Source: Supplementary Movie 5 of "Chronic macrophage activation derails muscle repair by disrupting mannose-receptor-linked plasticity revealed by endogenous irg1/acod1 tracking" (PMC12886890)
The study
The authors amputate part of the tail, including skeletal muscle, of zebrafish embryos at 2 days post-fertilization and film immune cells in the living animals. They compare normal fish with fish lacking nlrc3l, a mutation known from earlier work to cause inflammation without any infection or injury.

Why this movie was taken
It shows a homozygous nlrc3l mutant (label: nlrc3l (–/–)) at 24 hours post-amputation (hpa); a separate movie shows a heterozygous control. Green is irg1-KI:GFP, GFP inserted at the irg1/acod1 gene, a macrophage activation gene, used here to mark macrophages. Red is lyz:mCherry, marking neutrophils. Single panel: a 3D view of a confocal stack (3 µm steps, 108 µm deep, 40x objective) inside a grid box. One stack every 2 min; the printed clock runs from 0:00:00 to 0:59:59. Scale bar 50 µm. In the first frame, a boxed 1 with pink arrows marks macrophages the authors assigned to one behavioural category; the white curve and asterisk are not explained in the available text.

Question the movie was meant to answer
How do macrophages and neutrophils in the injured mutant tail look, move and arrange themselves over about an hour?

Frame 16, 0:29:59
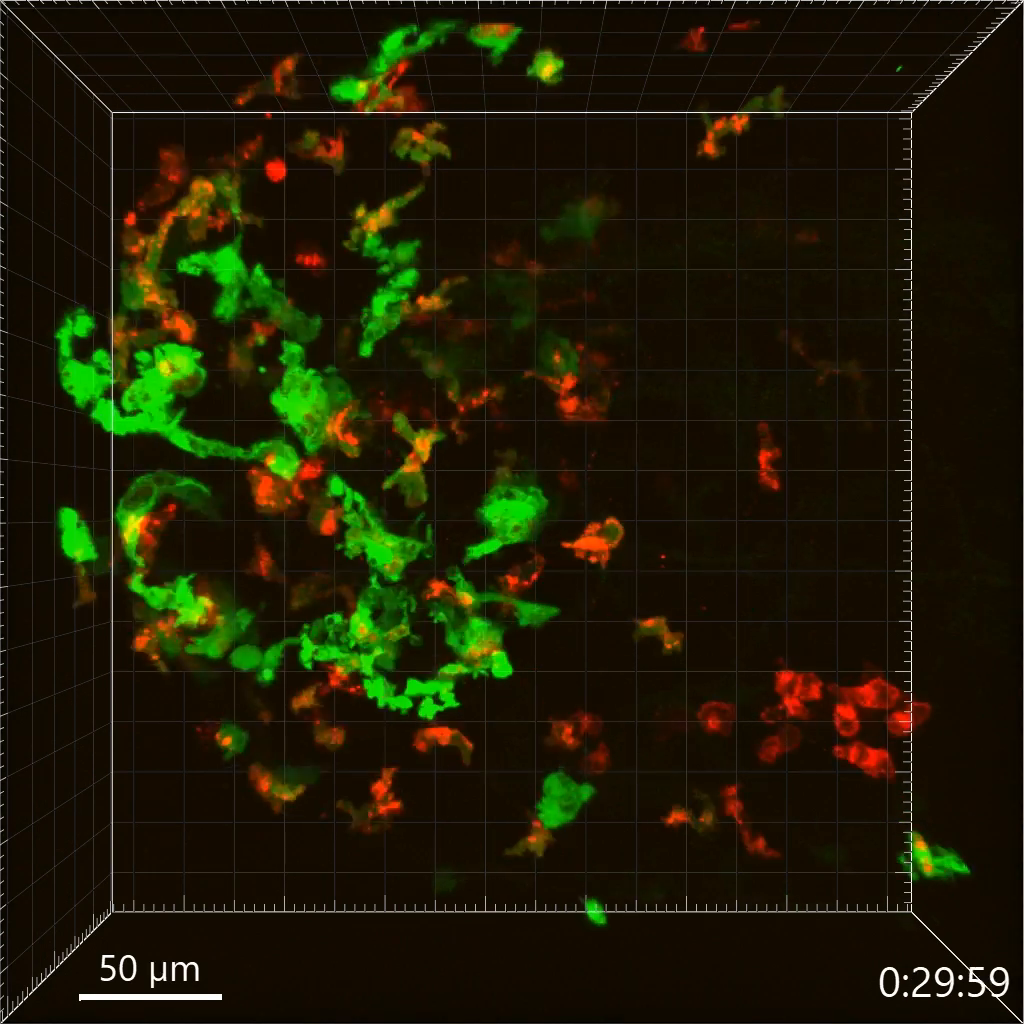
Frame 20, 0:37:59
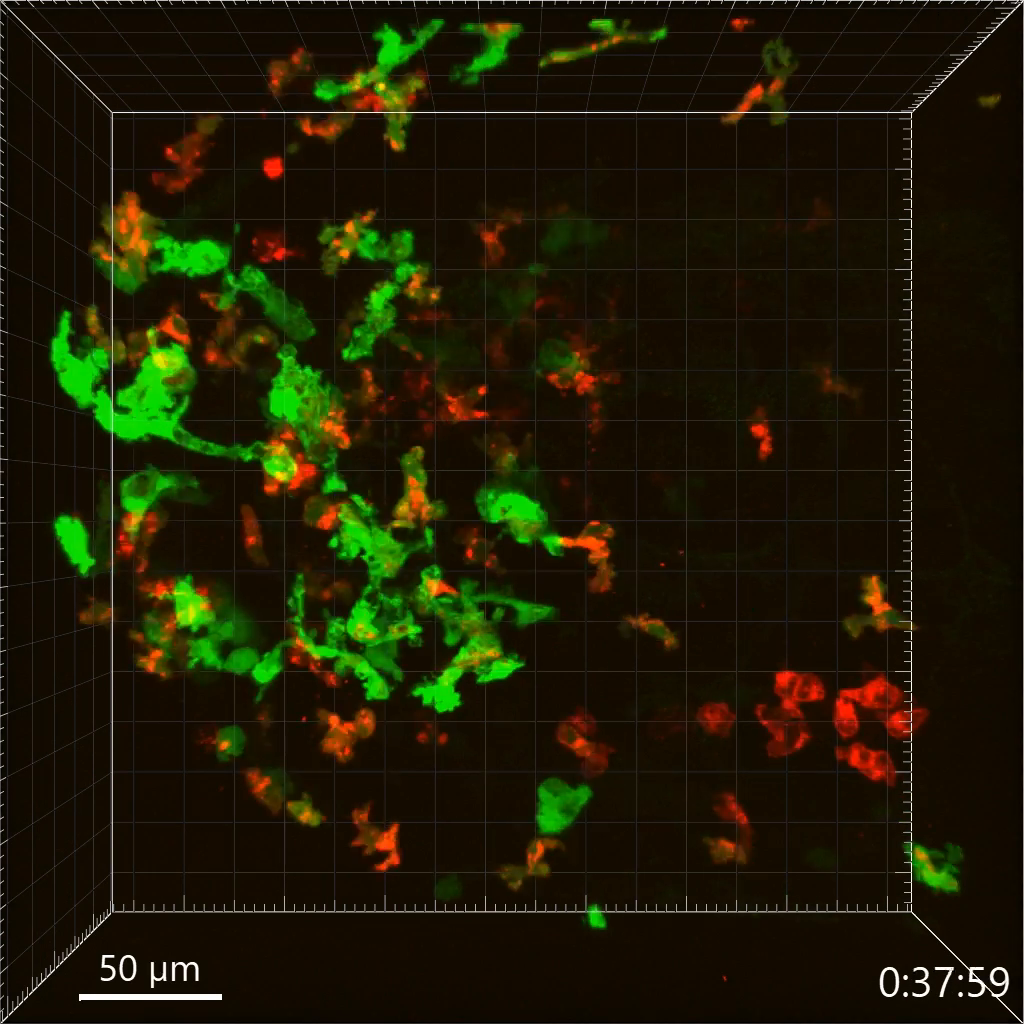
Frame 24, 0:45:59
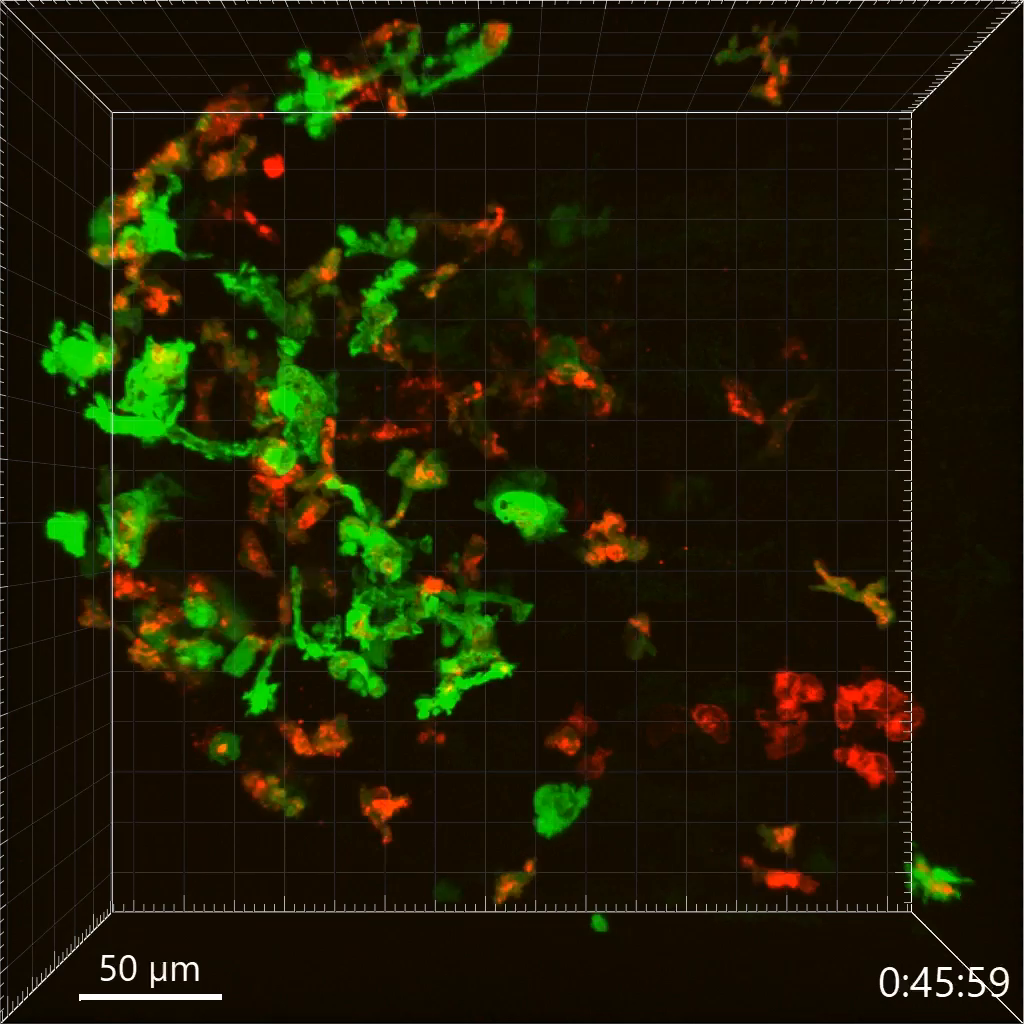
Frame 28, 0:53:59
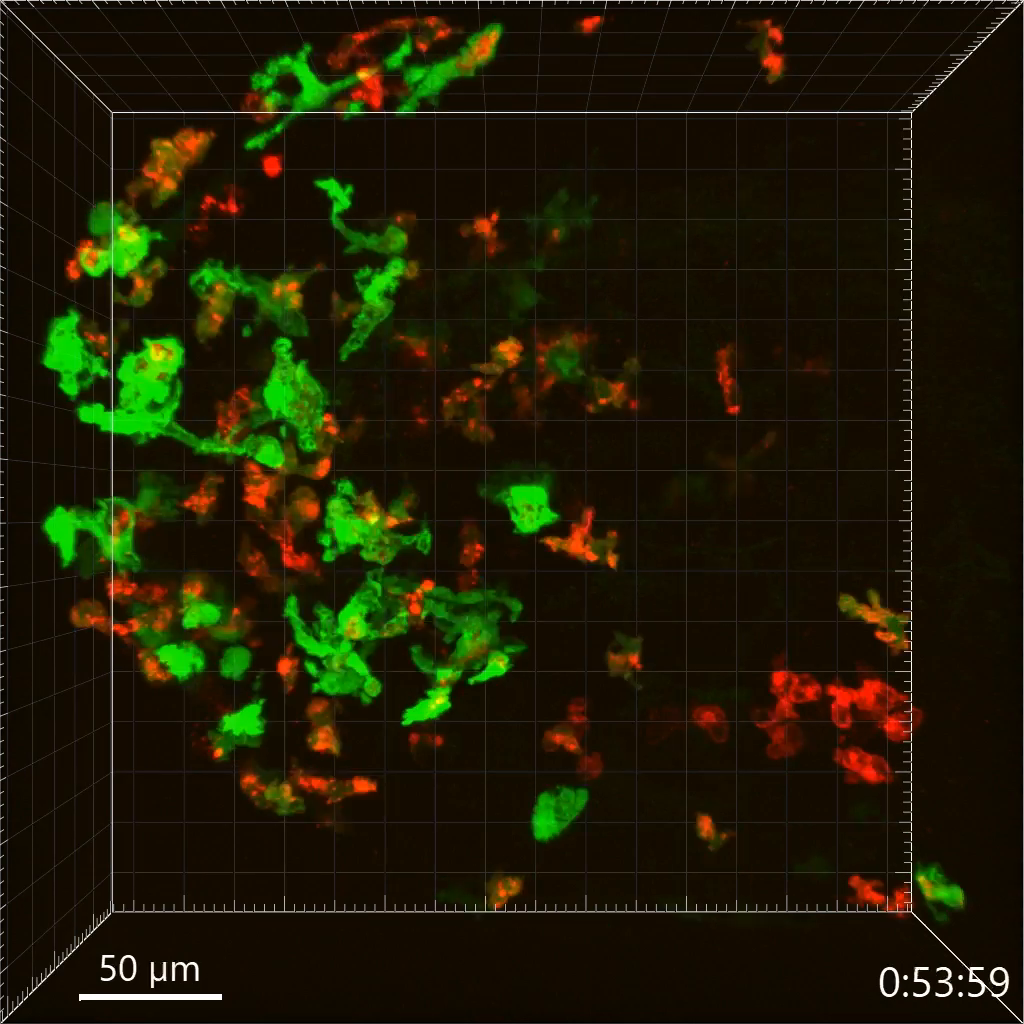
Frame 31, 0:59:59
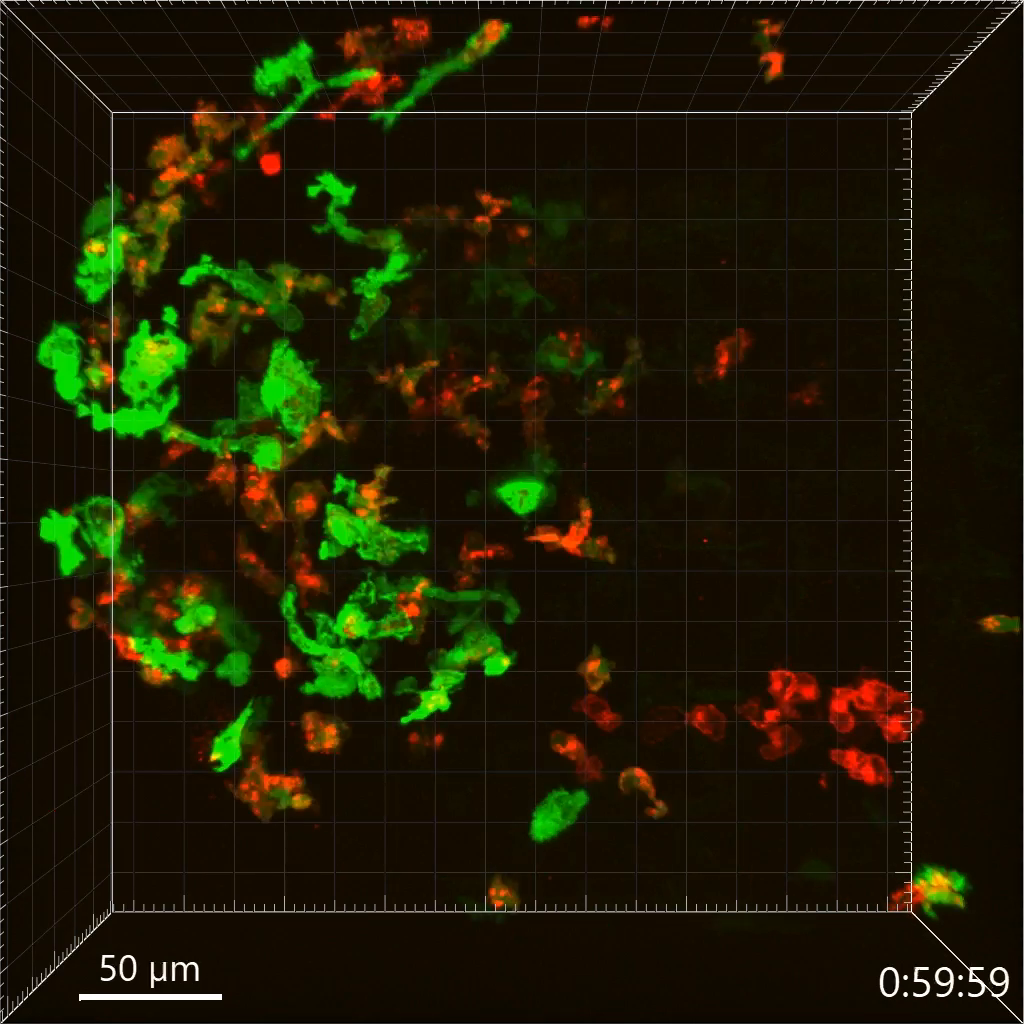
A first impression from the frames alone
A double-signal cell makes an out-and-back trip: enters from the trunk, pauses in ring shapes, then leaves along nearly the same path. Seen: a cell carrying both reporters enters from the trunk side around frame 17. It moves woundward roughly 50 µm by frame 22 and stays in one small area to about frame 26, taking a hollow ring shape at frame 22 and again at frame 25, with a stretched form between. It then heads trunkward and reaches the edge of the field by frames 30-31. The notes described these pieces separately (woundward crawl, ring, departure). Linked, they look like one cell that turns back far from the main cluster. Inference: it may have met a local target, wrapped it and lost interest, or hit a limit of the attractant field. This would be reverse migration by a cell that never reached the wound. Caveat: with 2 min sampling, two cells could have exchanged places.

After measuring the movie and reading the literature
A neutrophil enters, turns around and leaves
In one injured, chronically inflamed zebrafish tail, a single white blood cell (probably a neutrophil carrying a macrophage activation marker) crawled about 45 micrometres into view, looped far from the main wound cluster and left by nearly the same route, which ordinary neutrophil wandering could produce, though the cause was not tested.

What could not be tested comes first: why the cell turned, where it had been before, and whether such turns are commoner in nlrc3l mutants. There is one fish per genotype, no view of single planes, and the cell's earlier history lies outside the field.

What is seen is clear. One double-labelled cell enters from the trunk edge at frame 17, moves woundward, turns and leaves at frames 30-31. Its strip is empty in frames 1-16 and holds exactly one cell in 15 of 15 later frames, with steady size and colour, so an exchange of two cells is unlikely. By perspective, touching the picture edge places it within about 4-10 um of the near surface both on arrival and on exit; this rests on an inferred 319 um field. The excursion is 47-54 um, at 5.5-6.3 um/min, ending 4-5 um from its start. It did not pause: frames 22-26 contain 40-45 um of movement with an extra reversal. The rings, in 2 of 15 frames, are eccentric and mostly open, with nothing labelled inside. A bent crawling cell is the simplest reading, and an unlabelled target is not excluded.

The cell is probably a neutrophil. It carries lyz:mCherry and is several times faster than the paper's mobile mutant macrophages (Fig 4f), and the paper shows irg1 in some mutant neutrophils.

Random movement could bring it back: 24-33% of simulated target-free walks that went >30 um in returned to the entry line. Measurements against that reading are that a return as exact as this one was rare (0.15-0.25%, criterion set afterwards), both legs were fairly straight, and a second double-signal cell entering dorsally also left within about four frames, so 2 of 2 trunk-edge entries turned back. Two events in one fish cannot separate chance from a cue. A control lyz+ cell changed direction locally, but I documented no complete trip in the 2 other animals. 'Reverse migration' is too strong, since arrival at the wound was never seen.

None of the source figures I opened (Figs 2, 4, 5; Supplementary 10-13) tracks neutrophils, and Movie 6 leaves this cell unmarked. The nearest paper, PMC6856356, already describes bidirectional and random neutrophil motion at zebrafish wounds; PMC7917198 counts distant neutrophils that fail to arrive. What is left is one clean example in a new setting, of low interest until turn-backs are counted in mutants and siblings.

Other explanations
1. Two cells exchanged between frames, about 4%. Against: one cell in 15/15 frames, steady area and colour, empty strip before. Not formally excluded at 2 min.
2. Reversal after meeting and wrapping an unlabelled target, about 8%. For: two rings 6 min apart at nearly the same place, (832,565) and (831,559), opening on the same lower-right side. Against: nothing labelled inside, cell stretched and displaced between them. Untested.
3. Guidance cue (edge of attractant field, repellent, or a path such as tissue planes), about 10%. For: directed legs, 2 of 2 entries turned back. Against: no readout; in wild type, wound-leaving neutrophils fit diffusion better (PMC3413999).
4. Macrophage that had eaten a neutrophil, or another double-labelled cell, about 3-5%. Against: both signals reach the protrusions and the cell is fast; no mpeg1 channel.
5. Depth motion mimicking part of the lateral travel: may contribute, as depth at the turn is unknown.
6. True post-wound reverse migration: cannot be judged; earlier history is outside the field.

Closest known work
Nearest: PMC6856356 (opened, passages): bidirectional and random neutrophil motion at zebrafish wounds, Cxcr2-dependent. Same: neutrophils go both ways. Differs: tracks defined relative to the wound cluster, fin wounds up to about 2 h, not nlrc3l mutants. Left as new: only one clean example of a turn well short of the cluster, at 24 hpa, in an irg1+ lyz+ cell of an nlrc3l mutant.
PMC3413999 (opened, passages): wound-leaving neutrophils better described by diffusion; differs in that those cells had been at the wound.
PMC7917198 (opened, passages): not all distant neutrophils arrive after tail wounding (myd88 mutants 86.4% vs 96.7%; tlr2 mutants about 36%); differs: first hours, other genes.
PMC3401556 (opened, passages): review; early reverse movement as fast and directional as forward, argued there to be active. This speaks against a purely random account.
PMC7604347 (opened, passages): neutrophil speed, meandering, mpx+/mpeg1+ cells that behave like neutrophils; other reporters.
PMC4661044 and PMC10427629: search abstracts only.

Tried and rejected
Two-cell exchange: counted all objects in the strip; one in 15/15 frames. Drift: sub-pixel, with one 6 px value not reproduced. Different depth at arrival and exit: limited to the near face by perspective. Movie 6 as finer sampling: its 100 frames repeat the same stacks about three times. Reversal rates from automatic tracks: rejected, since links merge cells, pick up labels and split the focal cell (linked only frames 20-26). Edge-object count in both movies: positions only; it misses the dorsal cell after frame 13 and splits the focal cell at frames 18 and 30, so the count of 2 entries rests on viewing. Neighbour colour: other lyz+ objects are mostly 0.2-0.5 green/red, but some reach 0.5-0.55, so colour alone does not identify the cell.

